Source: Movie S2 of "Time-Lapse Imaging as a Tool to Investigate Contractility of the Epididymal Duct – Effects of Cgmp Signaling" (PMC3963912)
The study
The authors isolate short pieces of the epididymal duct from adult Wistar rats, keep them alive in medium at 34°C, film them, and test how drugs acting on cGMP signalling affect the activity of the duct's smooth muscle layer.

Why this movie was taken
It shows the same experiment as Movie S1, filmed faster (7 frames/s instead of 1 frame/s) for finer time resolution. The piece comes from the caput region, is held at its ends and otherwise floats in medium. The label "spontaneous" means no drug has been added. Single grey-scale view in transmitted light, 100× or 200×; no stain or fluorescent marker. The printed clock (min:s) runs from 00:00 to 00:26; with 95 frames in the file, some captured frames may have been left out. No scale bar is visible. The black asterisk is a mark added by the authors, not tissue.

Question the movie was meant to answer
Does the wall of an untreated duct piece move, and if so, where, when and in what pattern along the duct?

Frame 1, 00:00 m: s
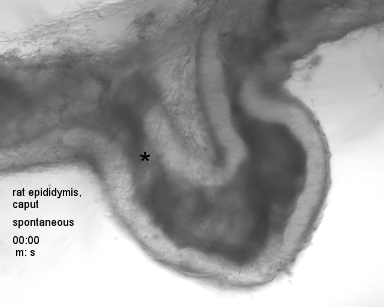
A looped piece of caput epididymal duct, still alive, is at the start of its recording with no drug added. Its wall has two working layers. The thick pale band with fine cross-striations is the epithelium, whose tall principal cells stand side by side facing the lumen. The thin darker rim outside it should hold the smooth muscle, with some loose connective tissue attached. The dark lumen probably holds densely packed sperm and luminal fluid, which scatter light, so the contents can serve as a natural tracer of any squeezing.

Sperm in the caput are known to be essentially unable to swim forward, so transport depends largely on the duct. In other work, its muscle contracts rhythmically without nerve input, while cGMP, acting largely through its kinase, generally relaxes smooth muscle. This untreated run asks what the muscle does by itself, as the baseline for such drugs.

The lumen is now wide and filled around the bend but narrow in both limbs, near the asterisk and at the opposite neck. Those narrow stretches could be contracted muscle, or simply the shape of a tightly folded duct; one frame cannot separate these. A contraction should narrow the lumen, bunch the epithelium inward and displace the contents, then reverse.

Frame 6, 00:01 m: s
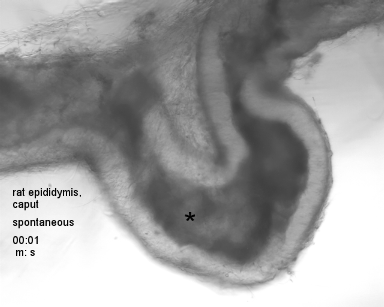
A spontaneous contraction is already under way in the first limb and passes into the bend within about a second. The limb is narrowest within the first half second and is reopening by the end, while its mouth narrows by nearly a tenth and then begins to recover. The outer wall of the lower bend moves inward last, so the narrowing has moved along the duct. Specks in the medium stay put, so the tissue itself is moving rather than the field of view.

A ring of shortening muscle should push the lumen's contents ahead of it, and they respond that way: the mottled material just inside the bend moves away from the limb several times farther than the walls beside it. The far wall of the bend yields outward, probably stretched by this push. A pull from the held ends may add to the shift, but it would not narrow limb, mouth and lower bend in turn.

The authors' asterisk now sits in the bend instead of the limb, as if following the same travelling contraction. Whether the push moves anything onward for good cannot yet be told.

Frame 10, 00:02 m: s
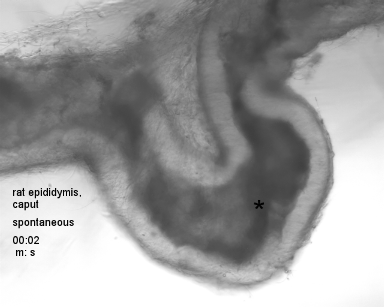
The contraction has probably travelled into the bend. The far wall low on the bend now draws inward while the inner fold advances toward it, so the lumen between them narrows at the asterisk. These walls move steadily over about a second and in opposite directions, which a simple tilt of the loop would not produce. Behind them, the wall where the first limb opens into the bend has swung back outward, and the lumen there has regained some width, as expected if its muscle is relaxing. Further ahead, the far wall higher on the bend still bulges outward, probably stretched by displaced contents.

Relaxation behind, shortening in the middle and stretch ahead strengthen the case for a travelling wave. Probably each muscle cell fires a brief calcium rise and excites its neighbour through gap junctions. The lower wall also slides back toward the first limb, perhaps pulled by the shortening or as recoil. The narrowing is shallow, and bulk flow through it remains unproven.

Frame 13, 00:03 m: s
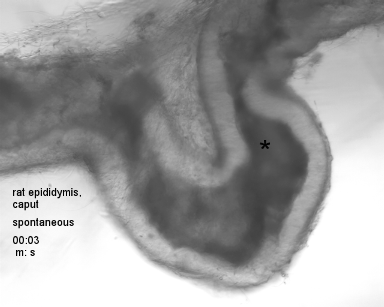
The contraction has probably moved further around the bend and now acts on its upper part, toward the neck of the second limb. The far wall there, which was bulging outward a second ago, now draws inward over several frames, as expected if its muscle has gone from being stretched to shortening. The far wall lower down is still edging inward, so neighbouring segments seem to overlap in activity rather than contract one at a time.

The inner fold, which had advanced into the lumen, now backs away by a similar small amount. It may be relaxing, but because both walls shift the same way here, the lumen opposite the fold's tip barely changes width, and some of this motion could be the loop being pulled sideways. Higher up, the entrance to the neck begins to narrow slightly. The order of events, limb to lower bend to upper bend, supports a travelling wave.

The dark contents of the upper pocket do not run on toward the neck. They slide back toward the lower bend, farther than the wall beside them, and the lower bend widens as they do, so its relaxing segment probably takes them up.

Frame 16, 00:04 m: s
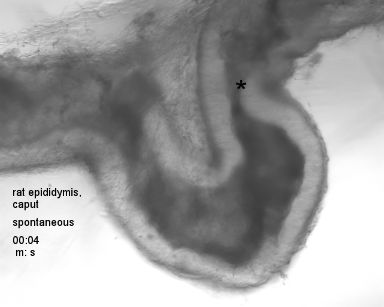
The contraction has probably reached the shoulder where the bend tapers into the neck of the second limb. The epithelium roofing the upper bend is drawn down into the lumen frame after frame, and the far wall below keeps edging inward, so the upper pocket becomes shallower. Shortening muscle outside the epithelium would do this, carrying the passive epithelial sheet with it.

The inner fold keeps backing away, slightly more than the far wall opposite advances, so the lumen at its tip widens a little while the space above it shrinks. That difference fits relaxation behind the active segment, although the inner wall of the second limb also shifts the same way, so some sideways pull on the loop remains likely. The first limb and lower bend barely move, as expected if they are now at rest.

The authors' asterisk now marks the neck, and its slit does appear to narrow there, briefly and only by about a tenth, some three seconds after the first limb did. The contents show no clear passage through it, so onward transport is still unproven.

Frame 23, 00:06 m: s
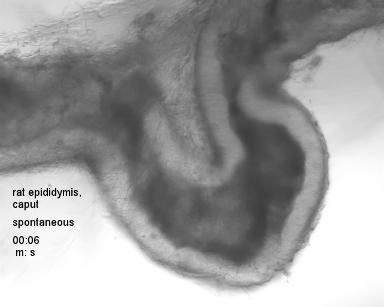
The contraction has probably passed through the shoulder and neck and out of view, and the bend behind it is relaxing. During the first half of this interval the shoulder's epithelium curls further toward the opposite wall and the notch outside it shifts the same way, then both nearly hold still. The neck's inner wall gives way by more than the shoulder advances, so the slit reopens and ends slightly wider than before. That shared swing is therefore not a continuing squeeze: sideways pull, perhaps from muscle farther along the second limb, accounts for much of it.

Over most of the interval the lower bend eases back, with the lower far wall moving outward, and the inner fold then edges back into the lumen, reversing their earlier displacement much more slowly than it arose. Calcium is probably falling in that muscle while stretched tissue and returning contents restore its shape. The darker band in the lumen shifts with this wall, without onward flow. The authors' asterisk is gone, suggesting they consider this wave to have left the visible stretch.

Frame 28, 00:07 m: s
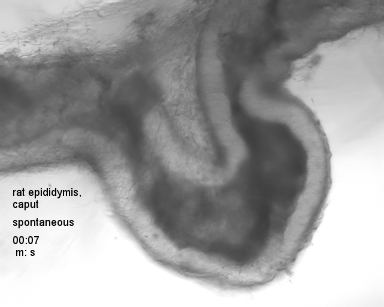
A second spontaneous contraction enters through the first limb, about seven seconds after the first. Late in the interval the limb narrows by several percent and its mouth by nearly a tenth, as the outer wall swings inward and the epithelium on the fold's side closes from opposite. This is quick, within about a second, and confined to that stretch, as expected of circular muscle shortening there.

The contents respond: the mottled material inside the bend moves away from the limb roughly twice as far as the walls around it, so the squeeze drives some luminal material forward. The lower bend also begins to narrow.

Meanwhile the inner fold, the inner wall of the second limb, the shoulder and the far wall of the upper bend all creep away from the first limb by similar steps. The lumen at the fold's tip and the neck's slit therefore keep nearly the same width. This is mostly bodily return from the first wave, probably driven by stretched connective tissue and the held ends, and perhaps helped by the contents now pushed in behind. The shoulder is still settling as the limb contracts, so one wave's recovery overlaps the next wave's start.

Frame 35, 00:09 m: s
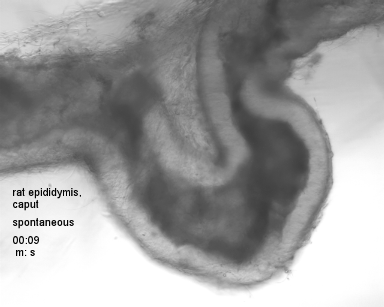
The second contraction leaves the first limb and travels along the lower bend to its base. The limb and its mouth reopen as their outer wall swings back outward, while the lower bend becomes narrowest about a second after the limb did, and the base shortly after that. Toward the end, the low far wall draws inward while the far wall of the upper bend is still moving outward. Reopening behind, narrowing in the middle and stretch ahead move along together, which passive recoil of the whole loop would not produce.

As the mouth reopens, the dark contents near it slide back toward the first limb, farther than the walls beside them, so much of the material just pushed into the bend returns. The squeeze is too shallow to seal the lumen behind it, which would let pressure push the contents back into the relaxing segment.

The same sequence carried the first wave from limb to bend about seven seconds earlier. Each muscle segment probably depolarizes, lets calcium in and excites the next.

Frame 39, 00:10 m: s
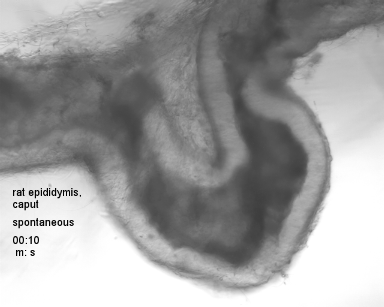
The second contraction is well supported and is travelling from the low bend into its upper part. The low far wall draws inward in steady steps while its epithelium slides around the base of the bend toward the first limb, as expected if the muscle outside it is shortening. The inner fold first edges toward this wall, narrowing the lumen between them slightly. In the last frames, the far wall higher up also begins to draw in, and the fold starts to back away.

This repeats the order of the first wave, lower bend before upper bend, about seven seconds later. Such repetition without a drug favours rhythmic excitation passing from cell to cell over a chance pull, although two cycles cannot establish a stable period. The first limb, which narrowed about three seconds ago, is now back at its relaxed width, so this wave too came from there.

The very base of the bend sags outward and the lower lumen widens, while the dark contents of the upper pocket slide back into it, farther than the wall beside them. The wave thus displaces contents backward past the active segment rather than clearly onward.

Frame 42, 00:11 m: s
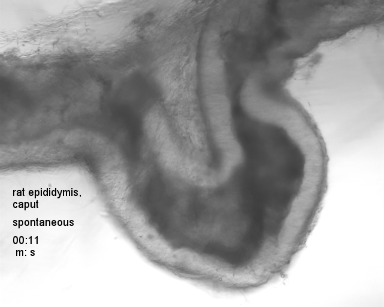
The second contraction has probably climbed into the upper bend and passes the shoulder at the neck of the second limb. The far wall there keeps drawing in, and the epithelium of the roof and shoulder is carried down into the lumen in steady steps, making the upper pocket shallower. The first limb and the base of the bend hold nearly still, so the activity seems to have left them.

The inner fold retreats slightly more than the far wall advances, leaving the lumen at its tip a little wider. At the neck, the slit narrows by about a tenth, reaches its tightest shortly before the end of the interval, and then starts to reopen as the inner wall yields. This comes about three and a half seconds after the first limb narrowed.

The first wave did the same in this segment some seven seconds earlier, which suggests that the muscle repeats a route as well as a rhythm. The shared sideways shift means that pull on the loop still contributes, and the contents show no clear passage into the neck.

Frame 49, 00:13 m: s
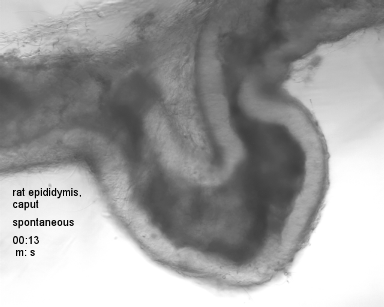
The second contraction has probably left the neck, and the bend behind it is relaxing. Early in the interval, the shoulder's epithelium and the notch outside it creep a little further toward the neck's inner wall, then nearly stop. The inner wall yields farther in the same direction, so the slit widens beyond its earlier width. Muscle farther along the second limb may be pulling both walls.

The lower bend returns first: the low far wall moves outward and the base of the bend slides away from the first limb over most of the interval. The inner fold and upper far wall, still moving toward the first limb at first, then reverse, and the fold pushes back into the lumen. Falling calcium in this muscle would let stretched tissue recoil while the shoulder still lies drawn over.

The first wave ended in the same sequence about seven seconds earlier, strengthening the case for a repeating, orderly cycle. The dark contents mostly shift with the wall during this slow phase. The first limb stays at its relaxed width and its outer wall hardly moves.

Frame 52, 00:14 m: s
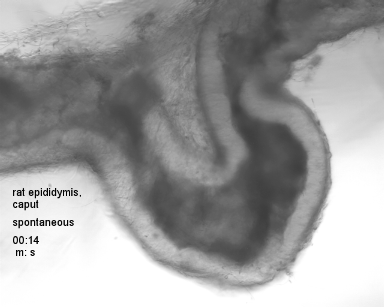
A third spontaneous contraction enters through the first limb. In less than a second the limb and its mouth narrow together, the mouth by nearly a tenth, as the outer wall swings inward and the epithelium on the fold's side closes from opposite. The mottled contents inside the bend move away from the limb about twice as far as the surrounding wall, so the squeeze again pushes material ahead of it.

The rest of the loop is still recovering from the second wave. The inner fold, the inner wall of the second limb, the shoulder's epithelium and the far wall all creep away from the first limb in small, same-direction steps. Stretched connective tissue and the held ends probably draw the loop back, and the incoming contents may add to this. The fold moves slightly more than the far wall, so the lumen at its tip narrows only marginally, and the neck's slit stays open.

The limb narrowed in the same way about seven seconds earlier, again while the shoulder was still returning. The rhythm therefore seems to reach this loop from the limb, though the muscle that fires first may lie farther up it.

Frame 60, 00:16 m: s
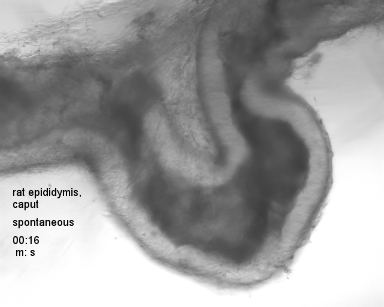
The third contraction travels from the first limb along the lower bend and reaches the low far wall. The limb and mouth reopen early in the interval, while the lower bend is narrowest about a second after the limb was, and the base follows half a second later. Late in the interval, the low far wall reverses and draws inward, and the tissue at the base slides with it toward the first limb, while the far wall higher up keeps its outward position.

As the mouth reopens, its outer wall moves back outward and the dark contents slide back toward the limb, farther than the walls beside them. Much of the material pushed in a second or two ago is thus returned, so this stroke may mix rather than transport.

Narrowing that runs from limb to lower bend to base, with release behind it, matches the two earlier waves at about seven-second spacing. Three such passages make a regular rhythm more credible. Excitation probably spreads from one muscle segment to the next while calcium falls in the segment behind.

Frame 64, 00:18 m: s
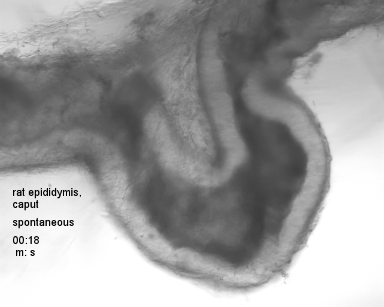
The third contraction is now well supported and is probably travelling from the lower bend into its upper part. The low far wall draws inward throughout, fastest at first and then more slowly, while its epithelium slides around the base toward the first limb. The upper far wall at first holds its outward position; only in the later frames does it edge inward and the epithelium of the roof begin to dip into the lumen. This lag is what cell-to-cell spread of excitation through the muscle would produce.

The inner fold hardly moves until late, when it starts backing toward the first limb, so sideways pull is again mixed with local shortening. The base of the bend sags slightly, probably under displaced contents.

The second wave passed this stage roughly seven seconds earlier, so route and timing now recur across three cycles without a drug. The dark streaks low in the lumen mostly shift with the wall, again giving no clear evidence of net transport.

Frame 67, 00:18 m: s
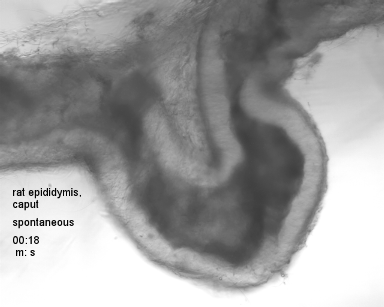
The third contraction has probably climbed to the upper bend and passes the shoulder at the neck of the second limb. In less than a second, the roof and shoulder epithelium dips further into the lumen and the upper far wall draws in, both in steady steps without a pause. The base of the bend and the first limb hold almost still, as expected if activity has moved on from them.

The inner fold retreats slightly more than the far wall advances, so the lumen at its tip does not narrow. The neck's slit does, by about a tenth, and it has begun to reopen by the last frame as the inner wall yields alongside the shoulder. Such a brief narrowing fits a short ring of active muscle moving through, while the shared sideways shift points to the whole upper loop being pulled as well.

The second wave did the same about seven seconds earlier, again some three to four seconds after the first limb narrowed. The contents show no clear passage into the neck.

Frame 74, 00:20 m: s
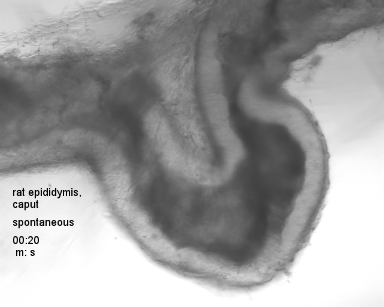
The third contraction has probably left the neck, while the bend behind it relaxes. The shoulder's epithelium and the notch outside it shift a little further toward the neck's inner wall, but that wall yields farther the same way, so the slit widens again.

The low far wall and base start back first, followed by the inner fold, which presses into the lumen, fastest at the end. The upper far wall follows later and less, so the lumen at the fold's tip narrows slightly through recoil, probably as calcium falls in the muscle below.

The first limb's outer wall stays nearly in place. The limb's mouth swings over with the bend, but both its walls move together, so for most of the interval this is bodily return rather than narrowing. The limb only begins to tighten in the last frame.

The dark contents mostly travel with the wall during this slow phase. Three passages about seven seconds apart support a steady intrinsic rhythm.

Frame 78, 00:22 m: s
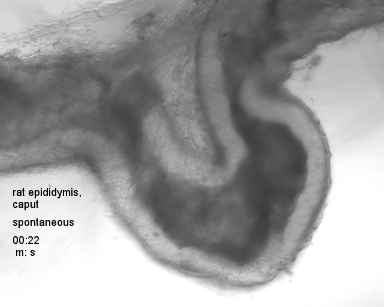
A fourth spontaneous contraction enters through the first limb, again about seven seconds after the last one. The limb and its mouth narrow within about half a second, the mouth by roughly a tenth, and both are already starting to reopen at the end as the narrowing moves on into the lower bend. This is muscle shortening in that stretch, because its two walls close toward each other rather than shifting together.

Low in the lumen, the mottled contents move away from the limb several times farther than the wall around them. That is a real forward push of luminal material, though this interval alone does not show whether it stays forward.

The inner fold, the neck's inner wall, the shoulder's epithelium and the far wall meanwhile creep away from the first limb in small, nearly even steps. Because these walls move together, the lumen at the fold's tip keeps almost the same width and the neck's slit stays open. Elastic return of the connective tissue and held ends fits that best, so recovery at the shoulder again overlaps the next wave's entry at the limb.

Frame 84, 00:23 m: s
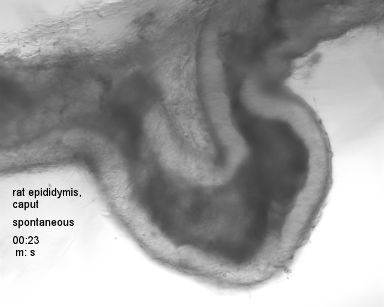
The fourth contraction moves from the first limb through the lower bend and reaches the low far wall. The limb and mouth widen back over the first part of the interval. The lower bend is narrowest early on and the base soon after, then both widen again. Mainly in the last steps, the low far wall draws inward and the base tissue slides toward the first limb, while the upper far wall keeps its outward position. Opposed motion within one loop points to local muscle shortening rather than passive return.

Where the first limb opens into the bend, the outer wall gives way and the mottled contents slide back toward the limb, much farther than the walls. Most of the material pushed forward a moment ago thus flows back through the reopening mouth, which favours mixing over a one-way stroke.

The low far wall began drawing in at this point near 00:09 and 00:16 as well, so the roughly seven-second rhythm holds without a drug, consistent with a pacemaker-like process in the muscle. The wave entered through the limb each time, though its true starting point may lie outside the view.

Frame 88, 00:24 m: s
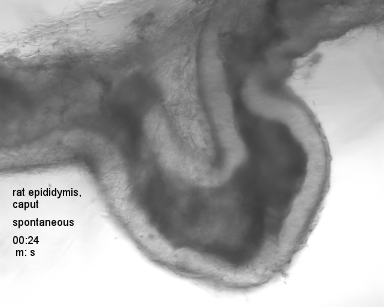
The fourth spontaneous contraction is passing from the lower bend into its upper part. The low far wall keeps drawing inward in small, steady steps while the tissue at the base slides toward the first limb and sags slightly. The upper far wall and the roof's epithelium barely move at first, then shift inward and down in the later steps. That delay again fits excitation spreading between coupled muscle cells rather than the whole loop being pulled at once.

The inner fold first advances slightly toward the far wall, then backs away as the upper wall moves in. The lumen at its tip therefore narrows very little, and sideways pull still contributes.

The third wave reached this stage about seven seconds ago, so the order from first limb to lower bend to upper bend has now recurred in four cycles without a drug. The first limb stays nearly still at its relaxed width. The dark contents of the upper pocket slide back toward the lower bend, farther than the wall beside them, and the lower lumen widens, so the displacement here is again backward and net transport is not shown.

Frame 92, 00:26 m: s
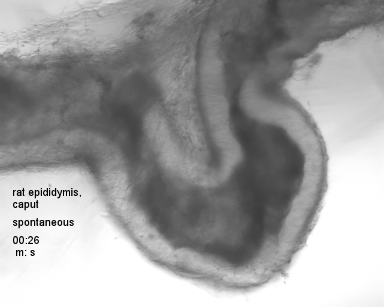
The fourth contraction has probably climbed past the shoulder into the neck of the second limb. The roof and shoulder epithelium dips further into the lumen and the upper far wall draws inward in small, steady steps, so the upper pocket becomes shallower. The base of the bend and the first limb hold nearly still, as expected if activity has left them.

The inner fold retreats slightly more than the far wall advances, so the lumen at its tip does not narrow. The neck's slit narrows slightly in the middle of the interval and is reopening by its end, as the inner wall gives way alongside the shoulder. The fold moves mainly sideways while the roof also descends, which favours local muscle shortening at the roof on top of a general pull on the loop. Ring-like squeezing outside this optical plane could be missed.

The third wave reached this stage about seven seconds earlier, so the untreated duct has now repeated the same route four times, probably through intrinsic, cell-to-cell excitation. The contents still show no clear passage into the neck.

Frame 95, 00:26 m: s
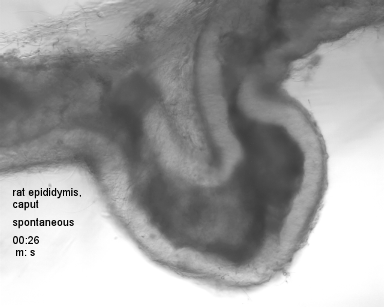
The fourth contraction is probably leaving the neck, and the bend behind it is starting to relax as the recording ends. Over well under a second, the shoulder's epithelium and the notch outside it creep further toward the neck's inner wall in shrinking steps, but that wall yields farther in the same direction, so the slit reopens. The fold's tip nearly holds still, while the low far wall and the base already ease back away from the first limb, probably as calcium falls in their muscle. The first limb shows no new narrowing.

Across the movie, the untreated duct wall does move: four contractions, roughly seven seconds apart, pass from the first limb through its mouth, the lower bend and the upper bend to the neck in about three and a half seconds each. This supports an intrinsic rhythm spreading between coupled muscle cells, though pacemaking and coupling are inferred. Each wave pushes contents into the bend and then lets them slide back, so their pattern is nearly restored every cycle and no net transport is seen.

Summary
The caput duct is a tube of tall epithelial cells wrapped in thin smooth muscle. The muscle's shortening carries the passive epithelium and dark contents, probably sperm and fluid, while stretched tissue and the held ends probably supply the recoil.

Without a drug, four shallow contractions ran along this loop. Each narrowed the first limb (00:00, 00:07, 00:14 and 00:21), then its mouth, the lower bend, the base, the far wall and finally the neck of the second limb (near 00:04, 00:11, 00:18 and 00:25), taking about three and a half seconds. The bend then returned slowly, and the next wave entered the limb while the shoulder was still settling. Cycles lasted about seven seconds.

Each squeeze of the limb pushed contents into the bend farther than the walls moved. They slid back as the mouth reopened and the wave climbed the far wall. Rhythmic excitation spreading between coupled muscle cells would explain the waves, though no electrical or calcium signal was recorded.

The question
Yes. The untreated wall moves rhythmically, and a shallow narrowing travels from the first limb to the neck in the same order each time. The limb and mouth narrow by roughly 5–10%, the lower bend by about a tenth, the wide upper bend by only a few percent, and the neck by about a tenth. The authors' asterisk follows the same route in the first cycle.

Unresolved are the true starting point, which may lie farther up the limb, and passage beyond the neck. Direction relative to sperm transport cannot be judged, because the duct's upstream end is not identified.

The paper's slower recording (Movie S1) appears to show the same loop mirrored: over 100 s the neck follows the lower bend by about a second every cycle, but intervals vary from about 5.5 to 9 s. The steady seven seconds here is therefore a short sample.

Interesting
1. Contents are pushed forward and returned, and their texture is nearly restored after each cycle. The back-and-forth is clear; that it means mixing with little net transport is moderately sure in this plane. The same group reported peristaltic contractions that moved sperm in all epididymal regions (PMC3765674), so the tightly folded, held loop may limit flow here. Tracking injected beads in a straight piece with open ends would test it.

2. The limb contracts again about three seconds after the neck closes, while the shoulder is still returning. The pacing site is probably at or above the limb rather than in the bend, which is a guess. Calcium imaging during gap-junction or calcium-channel block, and of isolated segments, could separate local pacemaking from spread.

3. After each neck squeeze, the shoulder and the neck's inner wall swing together toward the first limb while the slit reopens, so some apparent contraction is loop bending, perhaps from muscle farther along or from longitudinal shortening. The shared motion is clear, its cause unknown. Strain mapping of a straight, differently mounted piece, followed by muscle staining, would test this.

